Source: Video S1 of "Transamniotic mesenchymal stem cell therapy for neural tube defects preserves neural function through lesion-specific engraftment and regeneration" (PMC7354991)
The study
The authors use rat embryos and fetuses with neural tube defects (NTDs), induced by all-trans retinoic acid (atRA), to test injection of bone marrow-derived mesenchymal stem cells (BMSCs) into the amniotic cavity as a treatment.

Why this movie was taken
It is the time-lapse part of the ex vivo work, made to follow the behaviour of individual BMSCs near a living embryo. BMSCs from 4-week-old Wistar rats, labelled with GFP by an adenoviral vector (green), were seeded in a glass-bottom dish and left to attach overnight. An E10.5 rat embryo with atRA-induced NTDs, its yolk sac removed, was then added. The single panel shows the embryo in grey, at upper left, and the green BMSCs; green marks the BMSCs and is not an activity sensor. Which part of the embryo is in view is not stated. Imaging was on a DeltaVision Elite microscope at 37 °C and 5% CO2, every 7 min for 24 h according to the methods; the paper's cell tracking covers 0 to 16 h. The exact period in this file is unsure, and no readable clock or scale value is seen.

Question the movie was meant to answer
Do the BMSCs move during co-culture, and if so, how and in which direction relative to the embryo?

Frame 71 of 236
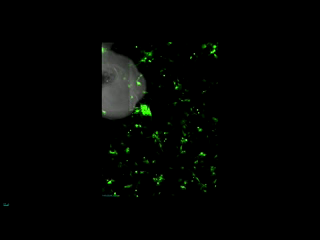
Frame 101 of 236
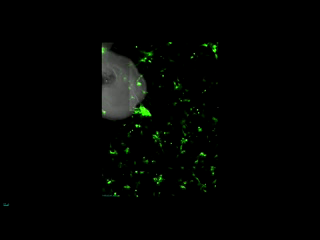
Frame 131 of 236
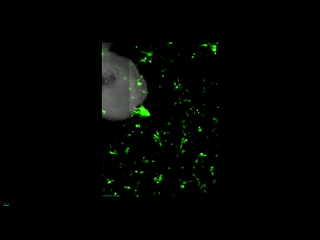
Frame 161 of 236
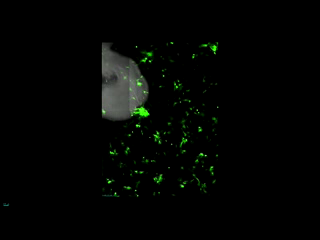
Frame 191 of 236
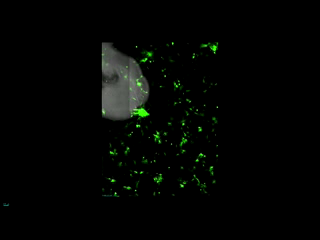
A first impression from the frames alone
Oblique lines in the embryo point toward the BMSC cluster while the margin bulges toward it: possible mechanical coupling. In the frames, one oblique line sharpens in this lobe at about frames 54-68, just before the cluster's outer corner collapses (about 74-77). It runs toward the cluster's apex. By about frames 189-236 several finer, roughly parallel lines are visible in the same lobe, and the margin here has bulged outward about twice as far as the cluster moved inward. Contractile stromal cells are known to wrinkle compliant substrates. Inference: the cluster may be anchored to the embryo and pulling on it, so tissue and cells draw together mechanically rather than by chemotaxis. Folding, swelling, settling or a focus change in the embryo alone could give the same lines.

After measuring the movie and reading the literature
Embryo edge bulges beside a stem-cell clump
In one movie of one embryo, the edge beside a tightening clump of stem cells bulged outward while a faint grey line appeared and then faded there, but nothing in the data tests whether the clump was pulling or the embryo was changing shape by itself.

What is missing comes first. This is one embryo and one clump, with no control without stem cells, no cut and no inhibitor; the only other movie does not resolve an embryo edge. Cause cannot be settled.

What is seen: a dense clump of labelled stem cells lies in a notch at the edge of a rat embryo with neural tube defects. A grey, non-green line emerges in the facing lobe from about frames 24-48, is strongest near frame 120, and is weaker later. The published 6-hour still shows at least two such lines, unmarked; at 12 hours they are not evident. Some late 'lines' are green cell processes. The edge advances about 9 pixels, roughly 150 um, with almost no field drift. Edge and clump shifts have a ratio of about 1 to 2.4 depending on period and measure, so 'twice as far' is not firm.

For pulling: before frame 60 only 4 of 17 edge rays advance, all on the lobe and notch side, and the embryo as a whole does not grow. The advance is greatest beside the clump throughout. The line points within 10 degrees of the clump in 7 of 9 blocks from frames 48 to 176, though 8 of 15 over the whole file. As the clump's corner collapses its bridge to the embryo brightens, and the edge then moves faster.

Against pulling as the main cause: after frame 60 all 17 rays advance and area rises 17%. The line fades while the bridge persists. At 2 of 2 sudden outer releases the edge did not recoil inward, although that tests the inner link only indirectly. The one other bridged group had no early bulge beside it. Similarly slanted ridges lie near the dark pit, far from the clump.

I infer that the embryo reshapes locally and later spreads, with the line a fold or strand of its own tissue (about 0.5). Pulling is a real rival (about 0.27) because general spreading cannot explain the early, local advance.

The paper describes migration only. Its outline moves outward in Fig. 3a, and all five clump-cell arrows in Fig. 3b end outside what looks like the starting outline. For this clump, therefore, the moving edge helped to put cells 'inside' the embryo; I did not test the other tracked cells. Stem cells pulling soft matrix into aligned lines is known (PMC2711623); only the embryo setting would be new, if proved.

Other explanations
(1) Clump anchored to the embryo and pulling it (first reader): ~0.27 as main cause. FOR: the four items just listed as against the best explanation, plus known MSC traction on soft matrix. AGAINST: fading line, late advance on all rays, no inward recoil in 2 of 2 outer releases, and the one other BMSC group whose strand touches the embryo (upper, f30-131; n = 1) had no outward bulge beside it in f1-108 (edge at y60 receded 132.9 to 130.7). Neither of the last two is decisive: loss of an outer anchor need not relax the inner link, and the upper group is smaller.
(2) Focus or illumination change alone: ~0.10, for the lines only. FOR: lobe brightness rises 82 to 102 and lower left-tile texture falls (high-pass SD 3.5 to ~2). AGAINST: ~9 px of edge motion with <=0.2 px field drift, and the one reliably tracked lobe cell moved with tissue, 131.0,97.1 to 134.1,98.6.
(3) Lines are BMSC processes: rejected for the main line, accepted for part of the late ones.
(4) Seam or compression artefact: rejected for the main line, visible in the published still. Not excluded for small steps in edge position, e.g. +1.0 px at y96 between f5 and f6 with no clump release.
(5) Mixed or other cause, such as rotation of the embryo: remaining ~0.13.

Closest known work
Nearest, PMC2711623 (opened, passages): human MSCs and fibroblasts contract fibrin, displace beads up to 450 um away and bundle fibres perpendicular to the cell edge, with myosin and actin inhibitors. Same: MSC traction at a distance with aligned lines. Differs: a gel and micrometre displacements; here ~150 um edge motion in an embryo, untested. Left as new: only the setting, donor MSCs beside a living mammalian embryo, and only if traction were proved.
PMC9915997 (opened, passages): stromal tension wrinkles a layered tissue model; blebbistatin given beforehand prevents it. Differs: engineered layers, cells inside the tissue.
PMC10866703 (opened, passages): a contractile fibroblast ring shapes the hair placode, with laser-ablation recoil. Differs: native cells, direct mechanical test.
PMC7354991 (opened): the source; reads the clump's motion as migration.
Abstract only: PMC4499882 (dynamic pulling in collective 3D migration), PMC6478854 (fibroblast contractions as a long-range cue).

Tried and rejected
Not run: splitting cell-to-edge distance into cell motion and edge motion for the 35 cells, so no claim is made for them. First crops missed the embryo. Unconstrained ridge searches locked on to a green cell near (134,99), so a low-green filter was used; even so, 3 of 15 blocks in the early file and 2 late ones picked other structures. Margin rows at y>=104 dropped because saturated GFP leaks into the grey estimate. Of five landmark tracks, one lobe cell was usable; the tracks near (141,75) and (144,92) failed, and (138,82) and (104,112) moved 0.4 and 1.9 px, the latter leftward, away from the clump. Line rotation matching clump bearing was not counted as evidence, as both are slow trends.

